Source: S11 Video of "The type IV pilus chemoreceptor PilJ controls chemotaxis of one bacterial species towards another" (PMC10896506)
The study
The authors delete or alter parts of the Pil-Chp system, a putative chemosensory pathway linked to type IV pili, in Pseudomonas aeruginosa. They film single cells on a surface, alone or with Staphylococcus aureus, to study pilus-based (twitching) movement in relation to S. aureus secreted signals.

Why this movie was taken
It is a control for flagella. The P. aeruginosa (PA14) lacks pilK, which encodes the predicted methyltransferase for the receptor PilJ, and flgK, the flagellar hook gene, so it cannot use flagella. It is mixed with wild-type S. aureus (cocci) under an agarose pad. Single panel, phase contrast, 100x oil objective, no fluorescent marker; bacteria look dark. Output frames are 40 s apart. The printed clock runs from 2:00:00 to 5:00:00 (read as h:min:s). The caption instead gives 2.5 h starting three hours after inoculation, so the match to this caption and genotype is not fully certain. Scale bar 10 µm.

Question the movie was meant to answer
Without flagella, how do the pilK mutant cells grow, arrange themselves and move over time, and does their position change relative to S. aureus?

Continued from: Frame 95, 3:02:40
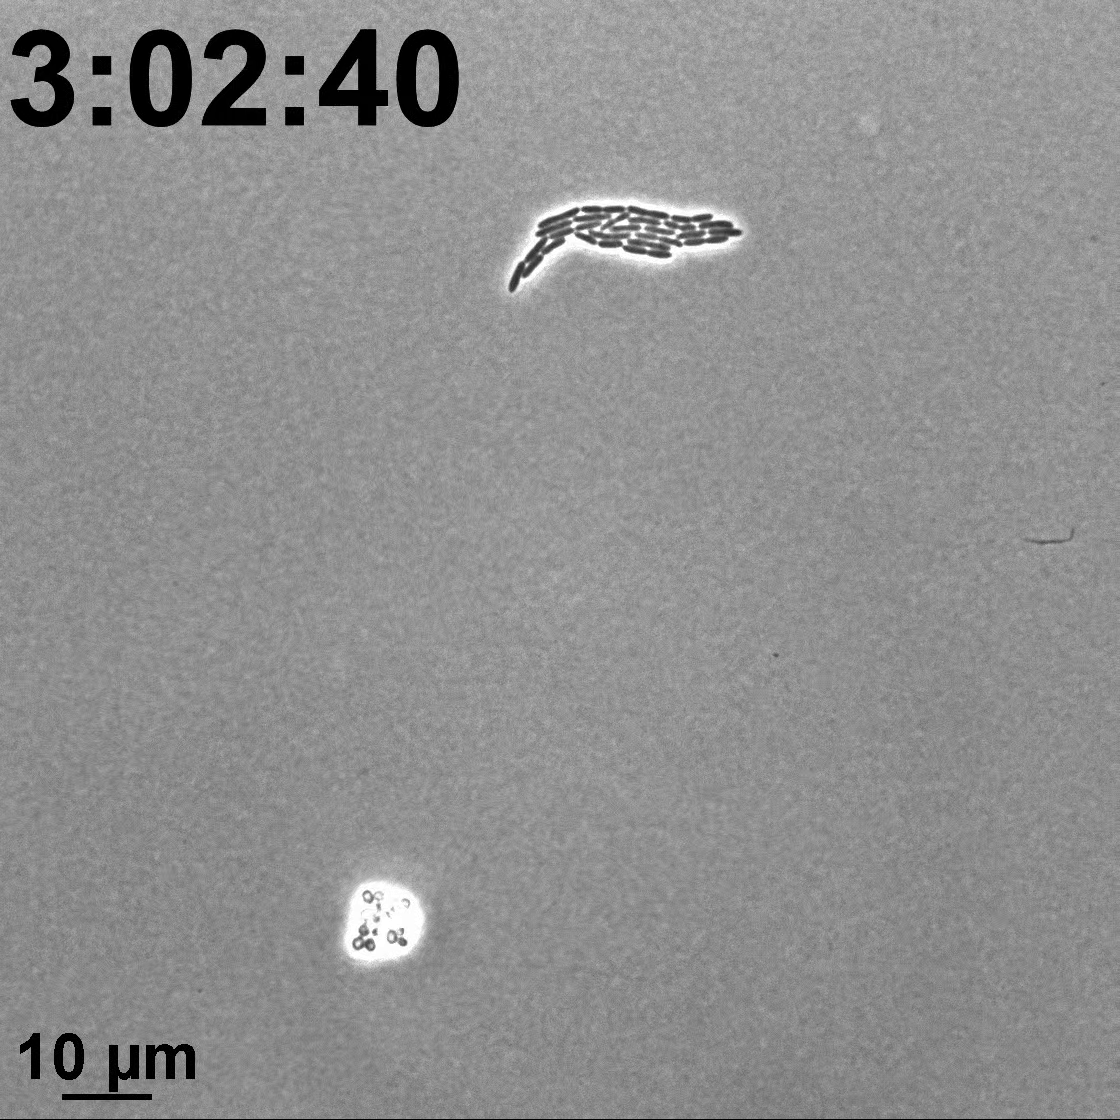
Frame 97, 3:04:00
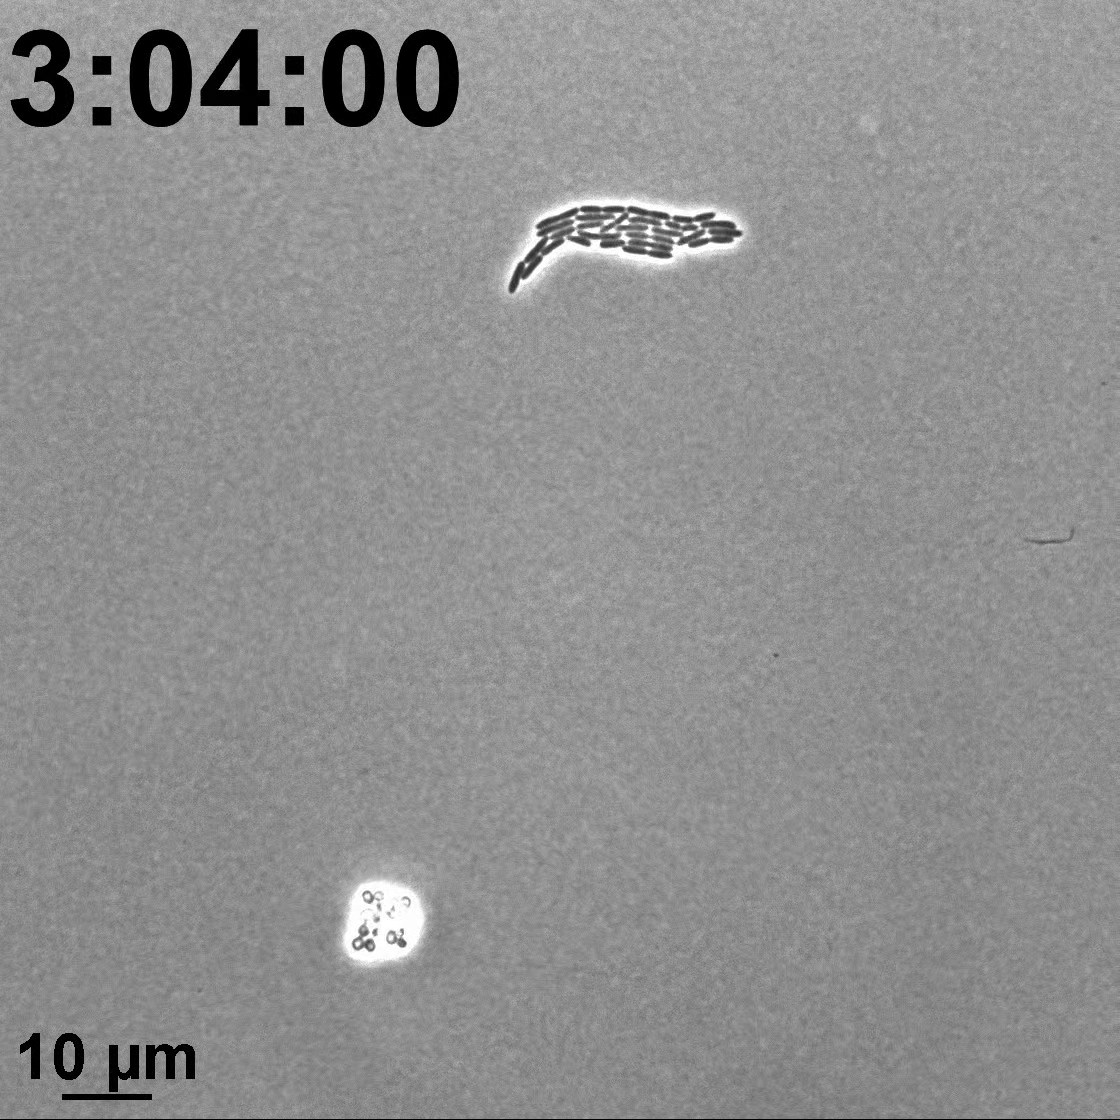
A few *P. aeruginosa* rods near the raft end farther from *S. aureus* re-pack, while the raft as a whole keeps its span of about 26 µm. The rods on that end's lower flank, which lay nearly flat, now tilt obliquely inward, and a rod on the opposite flank stands out at a slightly steeper angle. Most of this pivoting appears between 3:03:20 and 3:04:00, so it is quicker than the gradual sliding of the other arm.

Growth pressure could build until friction or adhesion between neighbours gives way, letting rods buckle and slip together. A short pilus pull between cells is a real alternative, because growth alone would add little length in 40 seconds. Neither tip advances measurably and no rod separates, so even if pili contributed, they produced local rearrangement rather than travel toward *S. aureus*.

The *S. aureus* cluster keeps its size and ring-like cocci, giving no new evidence of division or lysis.

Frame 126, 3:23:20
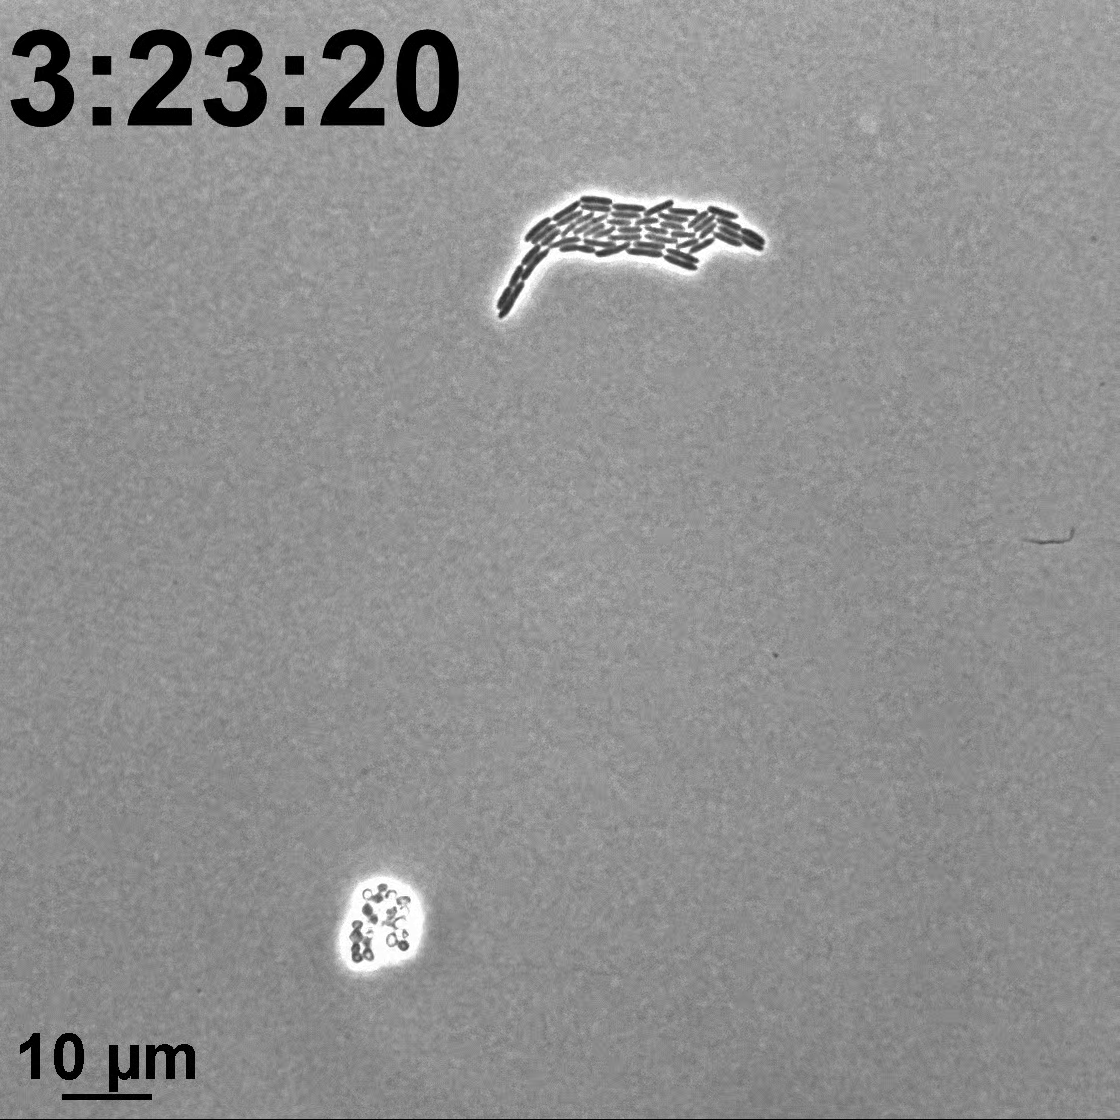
The *P. aeruginosa* rods keep growing and dividing as one connected raft, but more of the growth now goes into width. Over 19 minutes the span rises only from about 26 to 31 µm, less than in the previous long interval, while the middle broadens by roughly 1–2 µm as rods pack in and bulge both flanks. Both ends advance about 3 µm, so the arm's approach to *S. aureus* still looks like expansion.

In that arm, the trailing rod slides up beside the leader, partly in a quick step around 3:06 and then more slowly, undoing the earlier stagger; the pair then moves outward together. Around the same moment, rods on the lower flank slip outward by up to about 0.7 µm in 40 seconds. Rods elongating behind probably push both, though a weak pilus pull could contribute. Near the far end, lower-flank rods splay away from the tip and open a notch, probably as growth stress buckles the packing. No rod leaves.

The *S. aureus* cluster enlarges and contains more distinct cocci, including several dark ones. Two rim cocci lengthen and darken at about 3:15, and one has become a clear pair by 3:23:20, so division continues, although the pale, ring-like cells remain unexplained.

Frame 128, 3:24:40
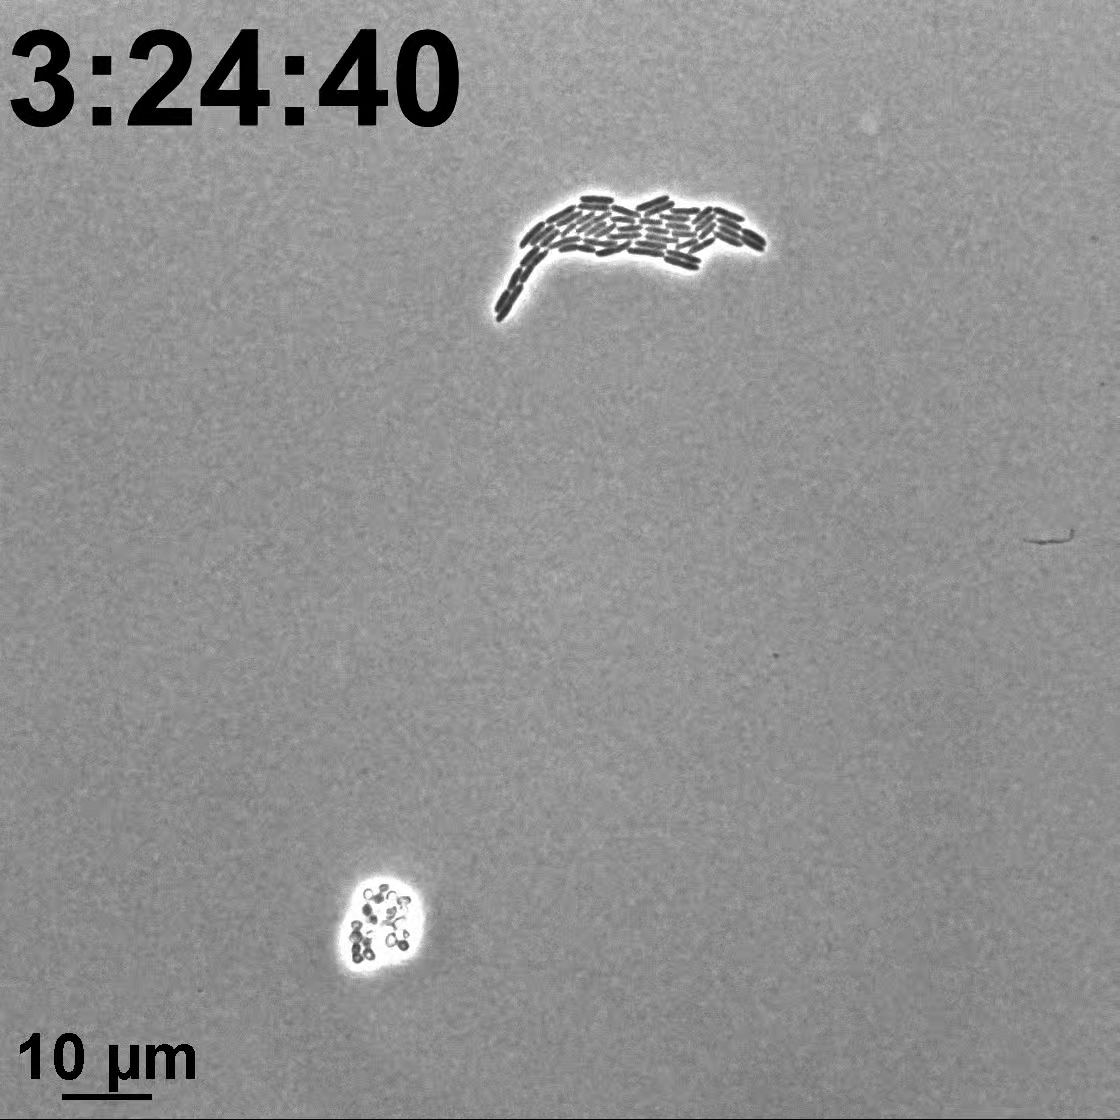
The *P. aeruginosa* rods re-pack on the raft's upper flank, the side facing away from *S. aureus*, while the colony stays connected. Near the middle of that flank, a nearly flat rod tilts inward toward its neighbour, and the oblique rod beside it shifts about half a micrometre and now lies paired with another rod, leaving a shallow notch between them. Little differs at 3:24:00, so most of this slip falls within the next 40 seconds. Elongating rods probably store compression until contacts give way and the packing buckles, as suggested for the quick pivot near 3:04; a short pilus pull between neighbours remains possible.

The arm nearer *S. aureus* and the rods at its base move outward by up to half a micrometre, slightly ahead of the recent pace, while the far end barely shifts. Relaxing pressure could explain this, and no rod breaks away, so it is not evidence of attraction. The *S. aureus* cocci show no clear division or lysis.

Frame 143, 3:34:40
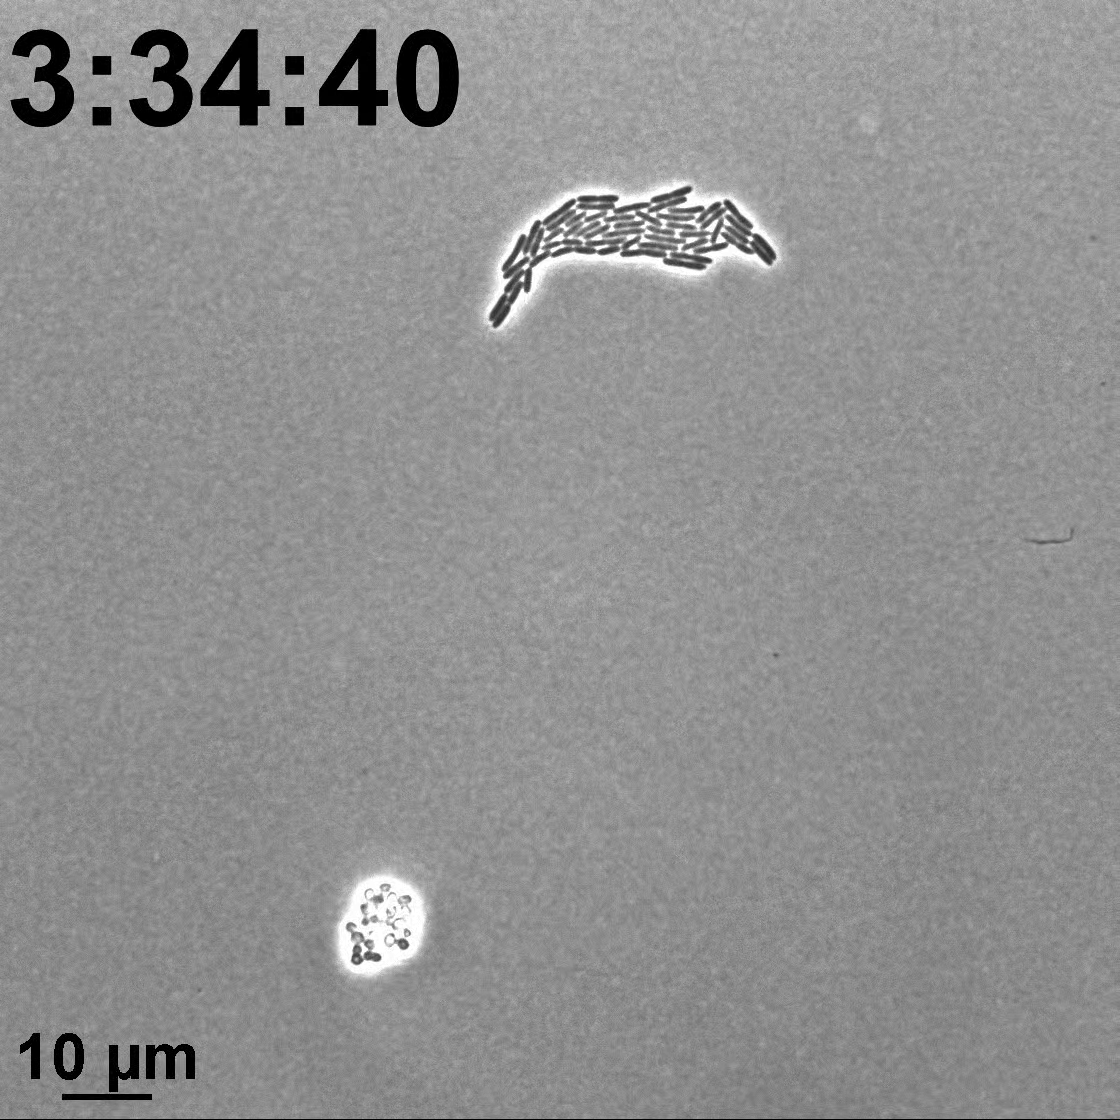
The *P. aeruginosa* raft is still growing, but its cells now relieve crowding more by sliding and bending than by lengthening the colony: over 10 minutes the span rises only from about 31 to 32 µm. The arm nearer *S. aureus* advances roughly 1 µm, mostly in the first few minutes, then nearly stalls. Meanwhile, from about 3:28, rods at its base slide gradually along its outer side, covering about 3 µm and thickening the once-slender file; near the end of the interval, another rod splays out on the inner side. Friction or adhesion probably resists pushing the whole arm forward, so elongating cells slip past it and buckle sideways. Weak pilus pulling could assist the slide.

The far end advances about 2 µm while bending, its rods tilting more steeply. Although this turns it toward the *S. aureus* side, packing stress explains it, and no rod leaves. The *S. aureus* cluster enlarges little, but one rounded rim coccus becomes a joined pair between 3:34:00 and 3:34:40, as abruptly as the split near 2:45, so at least this cell is dividing.

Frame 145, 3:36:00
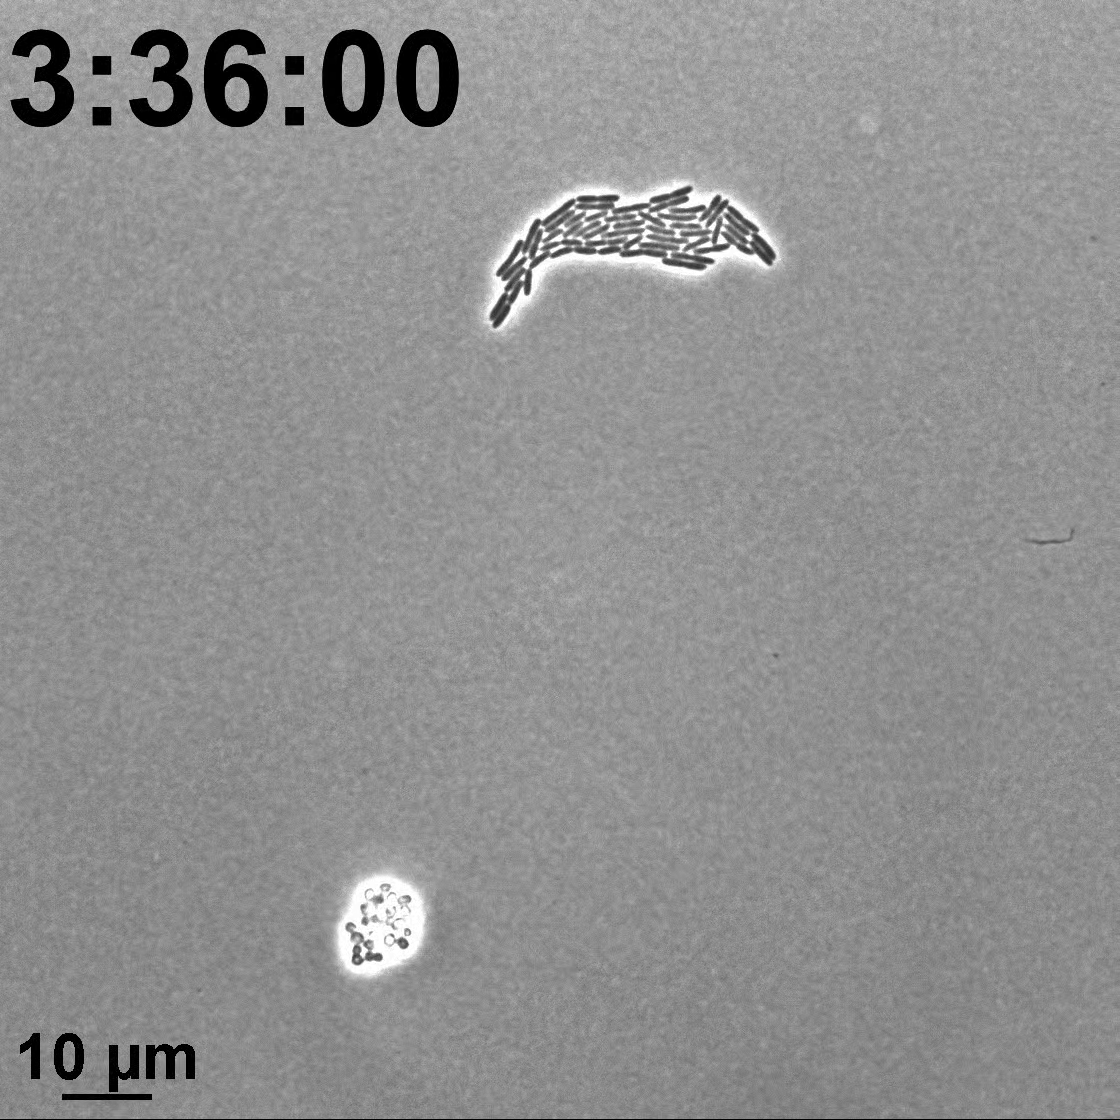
The *P. aeruginosa* rods keep sliding locally, but the raft does not lengthen measurably in these 80 seconds. In the arm nearer *S. aureus*, the leading pair holds its place while a rod on the outer side, behind it, slips a few tenths of a micrometre farther outward. This continues the sideways thickening noted earlier, and fits elongating cells bypassing a resistant tip.

Near the far end, a short oblique pair on the upper flank also seems to edge outward beside the tilted tip rods, by up to about half a micrometre, while the tip itself stays put. Growth pressure squeezing rods toward a free edge probably explains both shifts; weak pilus pulling remains possible, but no rod detaches or travels toward the cocci.

The *S. aureus* cluster keeps its size and its mix of dark and ring-like cocci, with the brief fading at 3:35:20 due to brighter illumination, so there is no evidence of lysis or division here.

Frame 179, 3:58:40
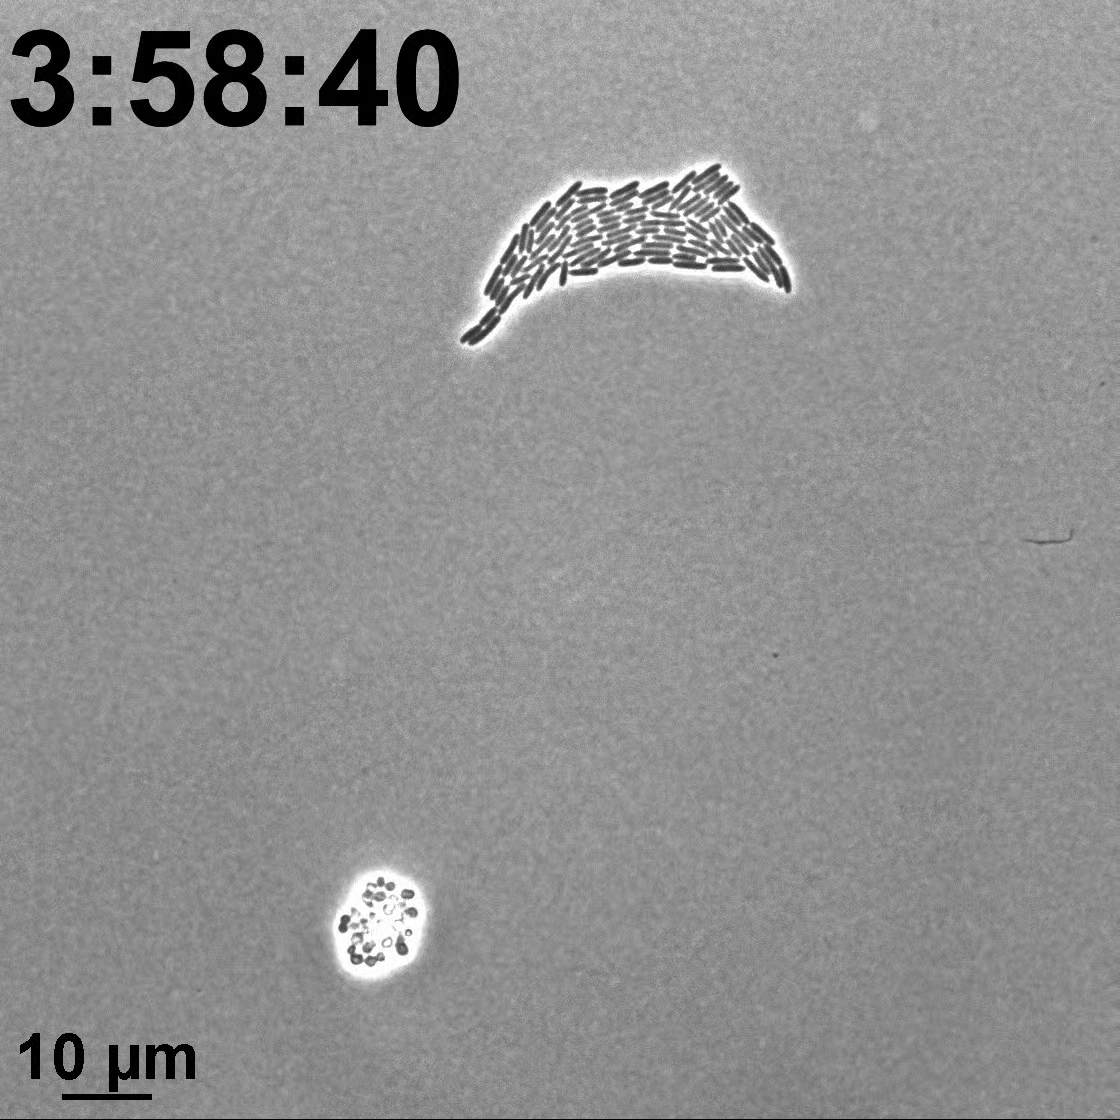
The *P. aeruginosa* rods keep growing and dividing as one raft, and crowding now spreads it sideways as much as lengthwise. Over almost 23 minutes the span rises from about 32 to 37 µm, while the middle thickens from roughly 6 to 9 µm. Near the far end, lower-flank rods slide into the notch and fill it by about 3:43. At 3:44:40 rods across the middle and lower flank shift by up to about 1 µm within 40 seconds, so the packing yields in a step rather than only by creep. On the opposite flank, rods then align into an oblique stack that bulges outward, clearest from 3:54. Elongating cells probably close gaps first, then escape compression at free edges by sliding along aligned neighbours.

At the arm nearer *S. aureus*, the leading pair advances almost 4 µm while its base thickens. Its path runs more across than toward the cocci, and the far tip advances similarly as it curves, so growth still explains the motion better than attraction. Weak pilus pulling remains possible, but no rod leaves.

The *S. aureus* cluster is larger, with more dark cocci around its rim, as expected if division continues. Its pale centre could hold damaged cells or cells stacked out of focus.

